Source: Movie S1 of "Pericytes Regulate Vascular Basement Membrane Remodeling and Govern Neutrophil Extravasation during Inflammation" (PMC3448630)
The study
The authors use inflamed mouse tissue and cultured mouse cells to examine how neutrophils (PMNs) and pericytes, the cells that form a sheath around small vessels, interact as neutrophils leave the blood.

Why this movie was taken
It is the vehicle-control half of a pair; in the companion movie the neutrophils were pretreated with PMA, an activator, instead of DMSO. Primary retinal pericytes from Immorto mice, TNF-α-treated according to the methods, were seeded on fibronectin-coated glass and left 4 h to spread. They were filmed at 37°C for 1 h alone; then washed, DMSO-treated mouse neutrophils were added and filming continued for 2 h. Single-panel phase contrast, 20x objective, no fluorescent markers. 36 frames; no clock or scale bar is visible in the first and last frames. The frame interval is not stated, though 3 h over 36 frames would be about 5 min per frame.

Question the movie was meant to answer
How do the shape and movement of the pericytes compare before and after DMSO-treated neutrophils are added?

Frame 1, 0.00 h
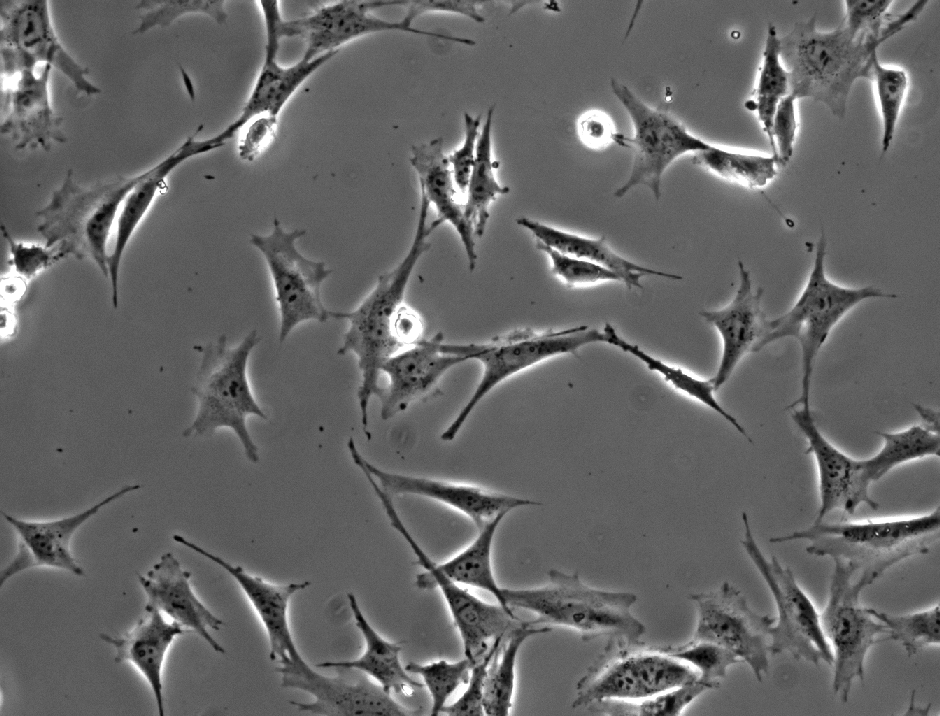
Pericytes wrap small vessels with long, contractile processes, and neutrophils leaving the blood must pass through the gaps between them. Here that sheath is reduced to its cells: TNF-α-treated retinal pericytes on fibronectin, without endothelium, basement membrane or flow. In adherent cells generally, integrins grip the fibronectin, actin polymerization pushes protrusions out, and RhoA/ROCK-driven actomyosin pulls inward. Cell shape reflects that balance, so a relaxing pericyte should lengthen or flatten, and a contracting one should shorten. The first hour supplies each cell's own baseline; the DMSO-treated neutrophils added afterward test whether cells not stimulated with PMA alter it.

By the protocol, the pericytes are still alone. Most have attached and spread into spindles or stars, and the concave edges between their pointed tips suggest tension strung between adhesions. Ruffled margins on some cells suggest active protrusion, while a thin strand trailing from one thick, phase-bright cell is probably a retraction fibre left as its edge withdrew. Many cells touch or overlap through their processes, but open substrate remains, leaving room to extend or migrate. A few round, bright cells are probably dividing, dying or poorly attached pericytes, and should not be counted as neutrophils. One frame cannot yet show movement.

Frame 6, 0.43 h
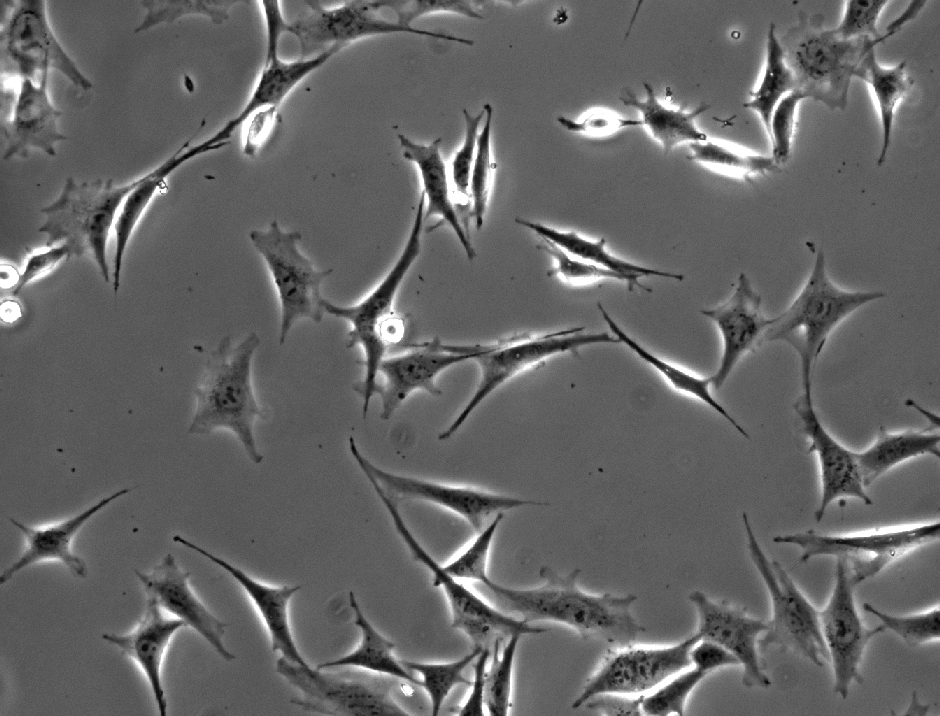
The pericytes are already contracting and remodelling on their own, so the baseline is not static. The clearest case is the star-shaped cell beside a round, bright one. Within about 10 min it pulled in its long arms, and it has since stayed compact with short spikes, some probably retraction fibres still anchored to fibronectin. Such speed fits actomyosin pulling as adhesions release. Its round neighbour did the opposite, flattening slightly and sending out a process on its far side, so that cell at least is alive and re-spreading.

Elsewhere the response is milder. Several cells slimmed, including the long cell at the centre and the upright trio, and lost ruffled margins while their tips held. Tension between fixed tips, with less lateral protrusion, could explain this; an adjustment to the filming conditions is possible too. One spindle also extended a tip past its neighbour's process. Most cells have barely migrated, so shape changes here mostly without travel, and without neutrophils.

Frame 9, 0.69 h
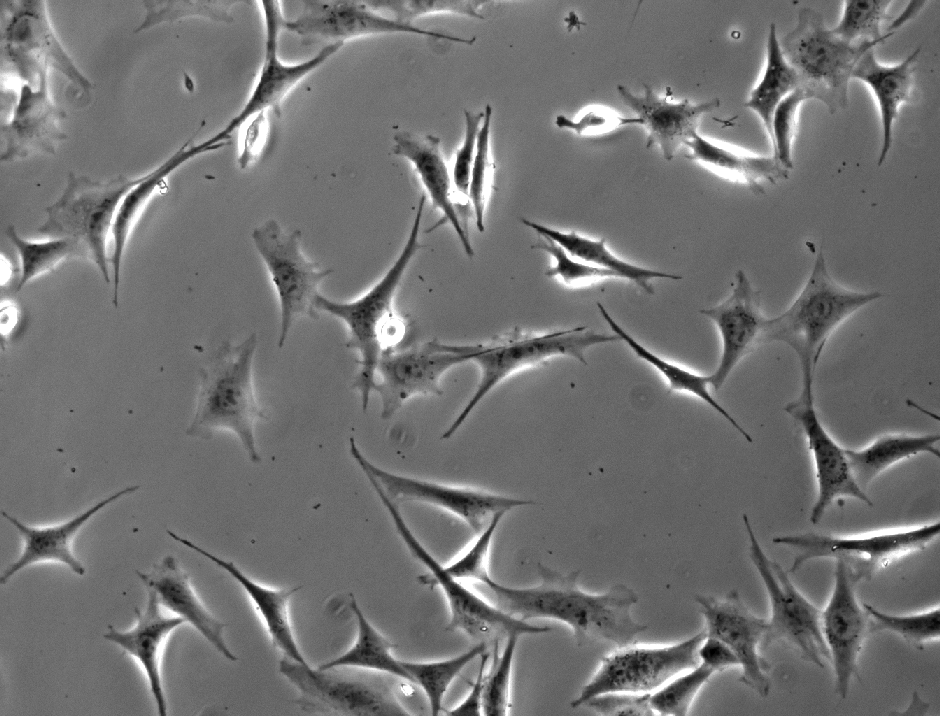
The pericytes are now mostly re-spreading, so the earlier contraction looks like one phase of a fluctuating balance rather than steady shortening. The compact star-shaped cell has flattened and broadened its arms, its body turning paler as it thins; the brighter background in the latest frame may exaggerate this paling, but not the wider outline. A small pericyte beside the two round cells went from a thick, phase-bright spindle to a flat, sharp-cornered triangle within about 5 min, then held that form. This probably reflects a burst of actin-driven protrusion followed by new adhesions that let tension reshape its edges.

The long central cell has regained some lateral protrusion, and its neighbour has spread flatter, so the slimming noted earlier was not a lasting trend. By contrast, a pericyte at the far right narrowed. The round cell beside the star has stayed round and bright despite its processes, so its re-spreading has stalled. Most cell bodies remain in place, with no wave of neutrophils yet, so individual cells widen and narrow spontaneously.

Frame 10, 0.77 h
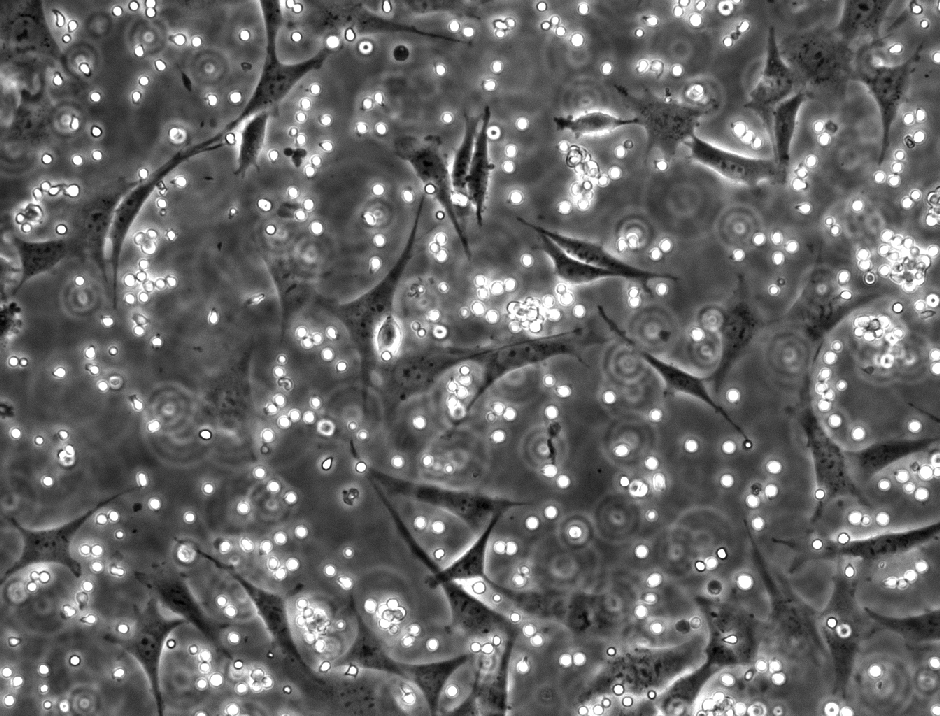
The DMSO-treated neutrophils have now been added, so the pericytes meet leukocytes for the first time. Hundreds of small, round, phase-bright cells appear within one frame, too abruptly for migration. Those surrounded by diffraction rings are probably still settling above the focal plane. Most in-focus neutrophils are round, as expected of cells not strongly activated, and some are clumped, perhaps from the preparation. A row follows the concave edge of the right-hand star-shaped pericyte. This could be adhesion or simply where they landed; only later frames can tell.

The pericytes kept their positions and most main processes, with no general collapse. Flat cells have nearly vanished and halos have weakened, but changed optics after the wash make thinning hard to judge. Outlines are more reliable, and two cells that were round have elongated: the one beside the compact star is now a dark-bodied spindle, and the one lodged against the left-central star is lemon-shaped, so neither was dead or permanently stalled. The protocol places the addition at 1 h, so this nominal 5 min step probably hides an interruption for the wash. The elongation may therefore have taken longer, and need not be a neutrophil effect.

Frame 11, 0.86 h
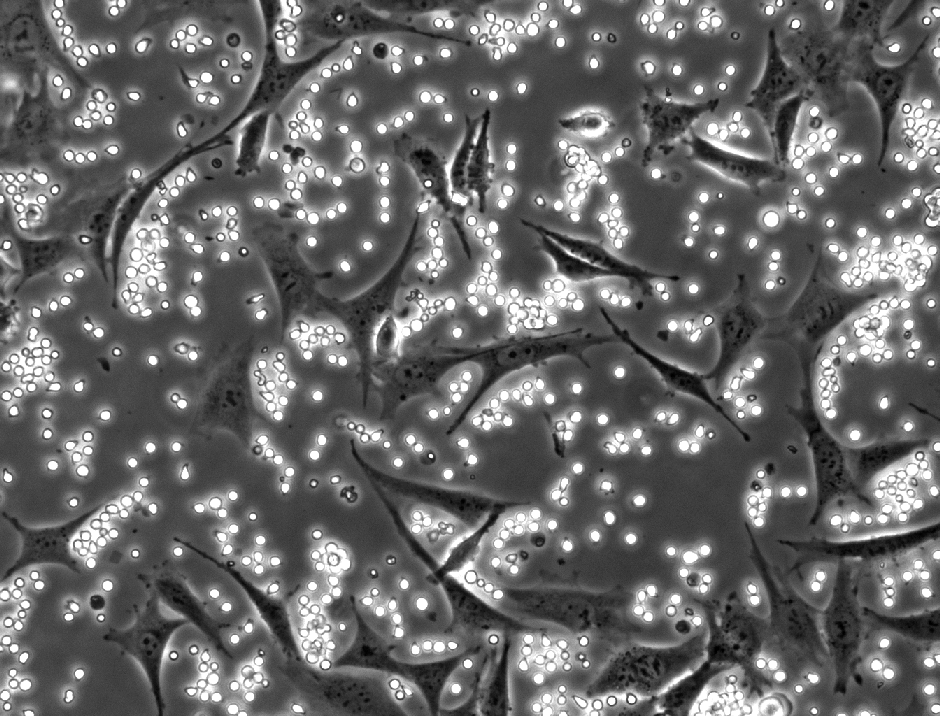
The neutrophils have nearly all settled among the pericytes. The diffraction rings are gone, and many more cells are in focus, gathered in the concave bays between pericyte arms and rarely over the cell bodies. Most are still round, with a minority oval or teardrop-shaped, so chemotactic crawling is unlikely to explain most of this. Probably they sank, rolled off the raised pericytes and lodged beside them, perhaps with some adhesion. The row along the right-hand star's concave edge has persisted, which fits either trapping or binding.

Flat pericytes are visible again, so their near-disappearance in the last note was optical. Most pericytes keep their outlines, but several contracted or turned ragged together. The newly elongated spindle beside the compact star near the top right pulled in its processes, lost contact with the star and became rounder and brighter, while the star drew in its arms to dark, beaded tips. In the upright trio, the left cell's body pulled up from a lower tail now joined by only a faint strand, and the right cell became ragged. The triangular cell bridging two long processes slimmed to a thin strut. Clustering of these contractions just after the wash suggests a brief response to handling or to the arriving cells, but similar contractions occurred in the first frames of the baseline, before any neutrophils.

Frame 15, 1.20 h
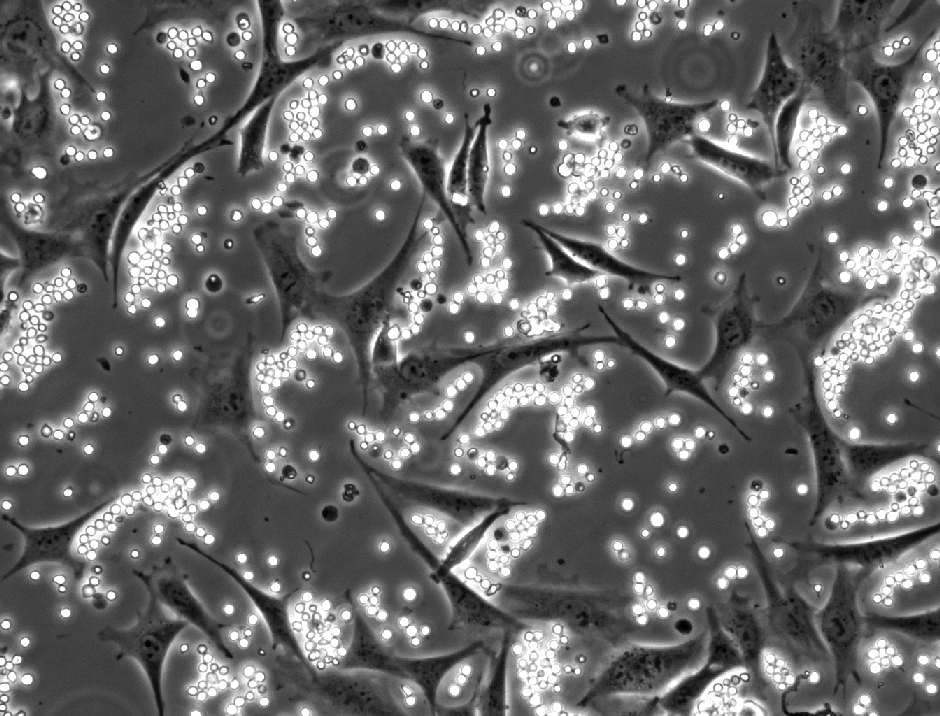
The neutrophils are collecting into larger groups while the pericytes largely hold their shape. Scattered neutrophils have merged into bands that follow the pericytes' concave edges, notably beneath the long central cell and beside the right-hand star, leaving more bare substrate between. They are still shifting: at first over half moved more than about half a cell diameter between frames, falling to roughly a third. They remain almost all round, with fewer teardrop forms than before, so polarized crawling is an unlikely cause. Loosely attached cells probably drift or roll until they meet a pericyte or one another, with some cell-cell adhesion. Several bands run parallel to an edge without clearly touching it, which argues against firm pericyte binding as the sole explanation.

The contractions seen just after the wash mostly reversed. The star near the top right re-extended pointed arms, and the left member of the upright trio smoothed into a slim spindle joined to its tail again, both within about 10 min. The small spindle beside the star stayed round and bright for most of the interval, then began flattening with short spikes. The compact cell beside the left-central star also flattened. Recovery while neutrophils were still gathering favours a passing disturbance; no shared lengthening or shortening has followed their addition.

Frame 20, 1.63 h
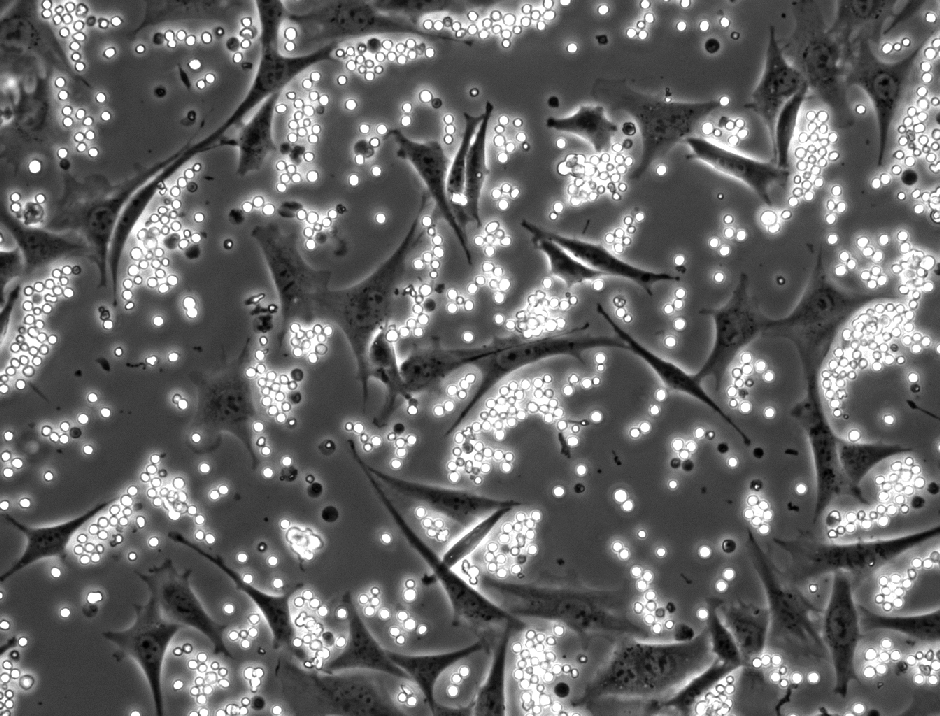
The neutrophils are packing more tightly while the pericytes keep making individual shape changes, still with no shared response. Beneath the long central cell, two loose groups merged within about 10 min into one dense crescent, which then held. Its cells are still mostly round, so passive gathering plus cell-cell adhesion remains likelier than chemotaxis. A bright, lobed body, probably a detached cell or clump, appears to have left the lower-right pericytes, crossed much of the field in about 10 to 15 min, then slowed. Such travel suggests currents or rolling, which could also sweep loosely held neutrophils together.

The small spindle near the top right has fully re-spread into a dark, pointed cell, completing its recovery, and its star-shaped neighbour flattened with a broader margin. The left member of the upright trio widened at its top. Conversely, a broad pericyte at the lower right narrowed to a spindle. These opposing changes resemble the baseline, and most main processes stayed in place.

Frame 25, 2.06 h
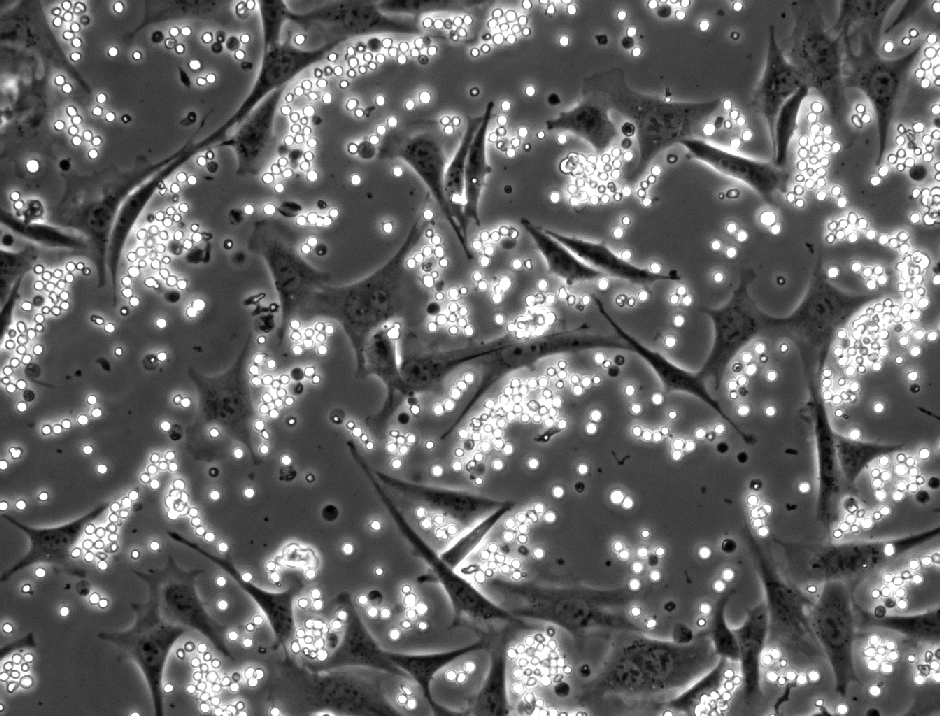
The neutrophils keep regrouping, and their hold on the pericytes looks weak. Beneath the long central cell, the crescent closed up within about 10 min into an oblique band and then held. Above that cell, the lower half of the chain along the left-central star's concave side broke up late in the interval and joined a compact clump away from the edge; the upper half stayed and bunched together. Firm integrin binding should have kept the chain in place, so trapping and cell-cell cohesion probably dominate, although the row beside the right-hand star persists. In a related human culture, cytokine-activated pericytes alone bound only about 7% of neutrophils, against 55% for endothelium [PMC3608600]. Nearly all neutrophils remain round.

Some neutrophils are failing instead: in one cluster near the lower-left pericytes a bright cell turned granular and then dark in place within about 10 min, probably by dying.

The pericytes still change shape individually. The left member of the upright trio spread a broad, thin margin at its top, and the star near the top right extended a ruffled margin, probably through actin-driven protrusion. Conversely, a cell at the left edge slimmed to a spindle, and the pericyte below the right-hand star narrowed from a broad body toward a spindle, consistent with local actomyosin tension. Most bodies stayed in place, so there is still no coordinated relaxation or contraction beyond the baseline repertoire.

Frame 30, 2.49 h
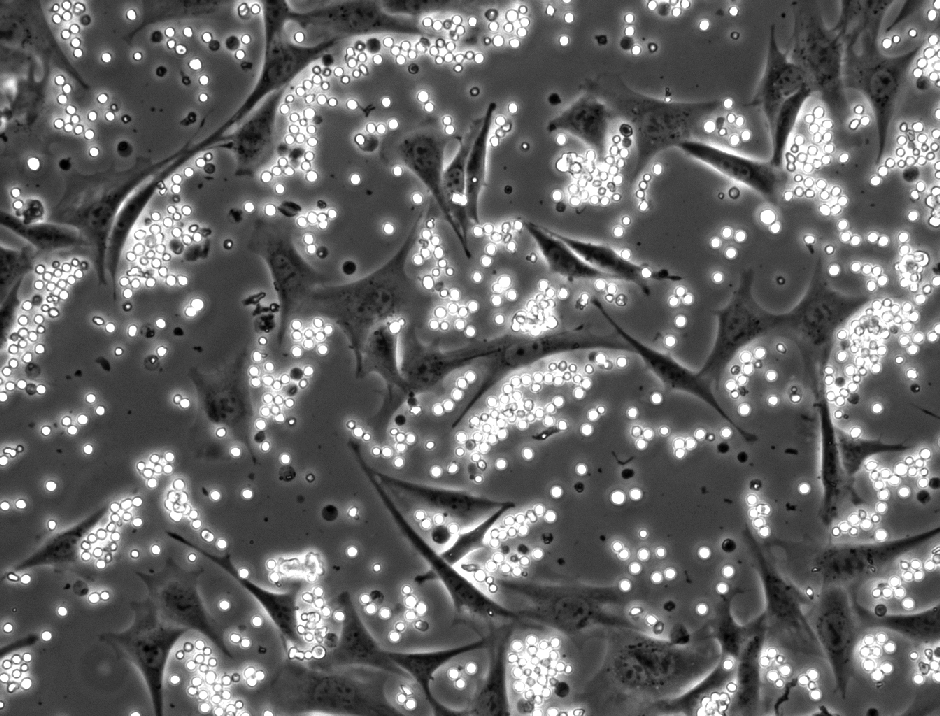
Several pericytes are now withdrawing margins they had recently spread, so retraction briefly outweighs protrusion. The left member of the upright trio's broad top margin thinned to a faint veil, and the star near the top right drew back part of its ruffled edge, leaving a smaller, frayed remnant. A star-shaped cell at the left edge pulled in an arm and became a spindle. The pericyte below the right-hand star contracted furthest, into a thick-edged spindle whose upper end pulled clear of the star's arm and left short threads, probably retraction fibres. The opposite also occurs: the strut between two long processes widened and put out a short side process, and the paired central spindles' right-hand end grew a short prong while its thin outer process kept its reach. Slimming was also common in the baseline hour, and most bodies remain in place, so this need not be a neutrophil effect.

The band beneath the long central cell spread toward the pericyte, and more of its neutrophils now line the concave edge. Most remain round and shift little between frames, favouring occasional drift and trapping over crawling, although weak adhesion could help hold them. Phase-dark round cells keep accumulating. Beside the strut, a small bright clump gave way to a swollen, granular cell and then a dark disc within about 10 min without leaving its place, which fits a dying neutrophil better than one drifting in already dark.

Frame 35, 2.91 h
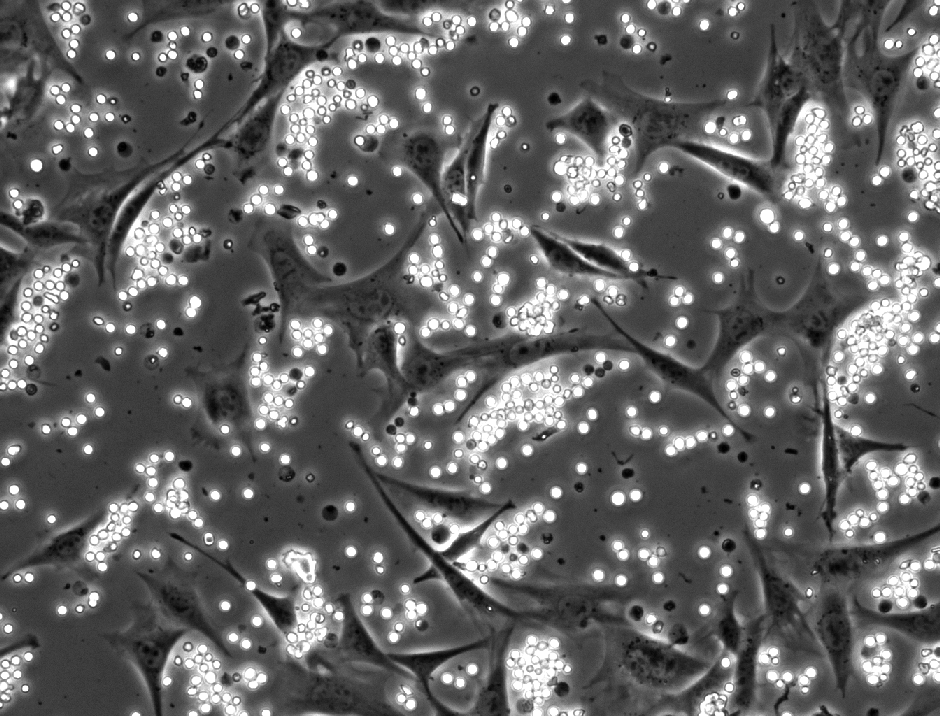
The neutrophils are still regrouping, though slowly, while the pericytes make small, local withdrawals, and about two hours together have produced no shared shape response. Only about one neutrophil in eight now moves more than half its diameter between frames, far fewer than soon after settling, so currents have probably died down or weak attachments have strengthened. Beneath the long central cell, the band drew back into a denser cluster, leaving fewer neutrophils along the far part of the concave edge. Its earlier spread toward the pericyte was therefore temporary, which favours cell-cell cohesion over firm binding. The arc beneath the long upper-left pericyte likewise gathered into a broader clump as its chain thinned. Most neutrophils remain round. Phase-dark round cells now number about 35-40, a small minority. Near the top-right pericytes, one that had already faded from bright to a grey ring turned fully dark in place within about 10-15 min, suggesting a dying cell losing its membrane barrier rather than a new arrival.

Among the pericytes, the broad granular cell at the lower right narrowed into a darker, pointed form, and a lower-left spindle's body became more compact behind a thin process. The paired central spindles also drew in their left tips slightly. Local actomyosin tension with adhesion release probably explains these changes, but most bodies and main processes held, as in the baseline hour.

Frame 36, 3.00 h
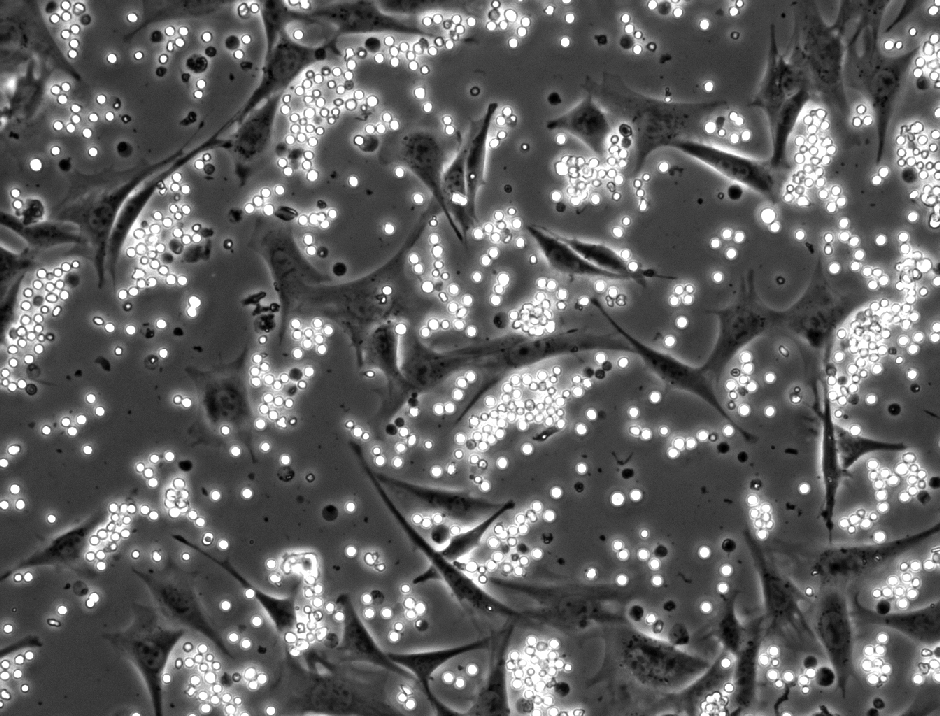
The pericytes end the recording essentially as they were at the last frame, with bodies, long processes and concave edges held in place, so adhesion and tension are close to balanced over these few minutes. Across the movie, individual cells contracted and re-spread both before and after the DMSO-treated neutrophils arrived. No shared lengthening or shortening is evident by eye, though a subtle average shift would need measurement.

The neutrophils are still exchanging places. The clump beside the left-central star's upper tip loosened into a strand, while a trio on open substrate became a group of four. The dense groups beneath the long central cell and beside the right-hand star persist. One neutrophil in the bay beneath that star went from round to oval without moving, as it has done before, so it may be flexing or turning on the spot rather than starting to crawl. Phase-dark cells are still being added in two ways. One appeared on bare substrate near the right-hand group, so it had drifted or settled there already dark. Another, in a small cluster near the lower right, had flattened and lost its brightness by the previous frame and is now dark in the same place, as expected of a neutrophil dying where it sits.

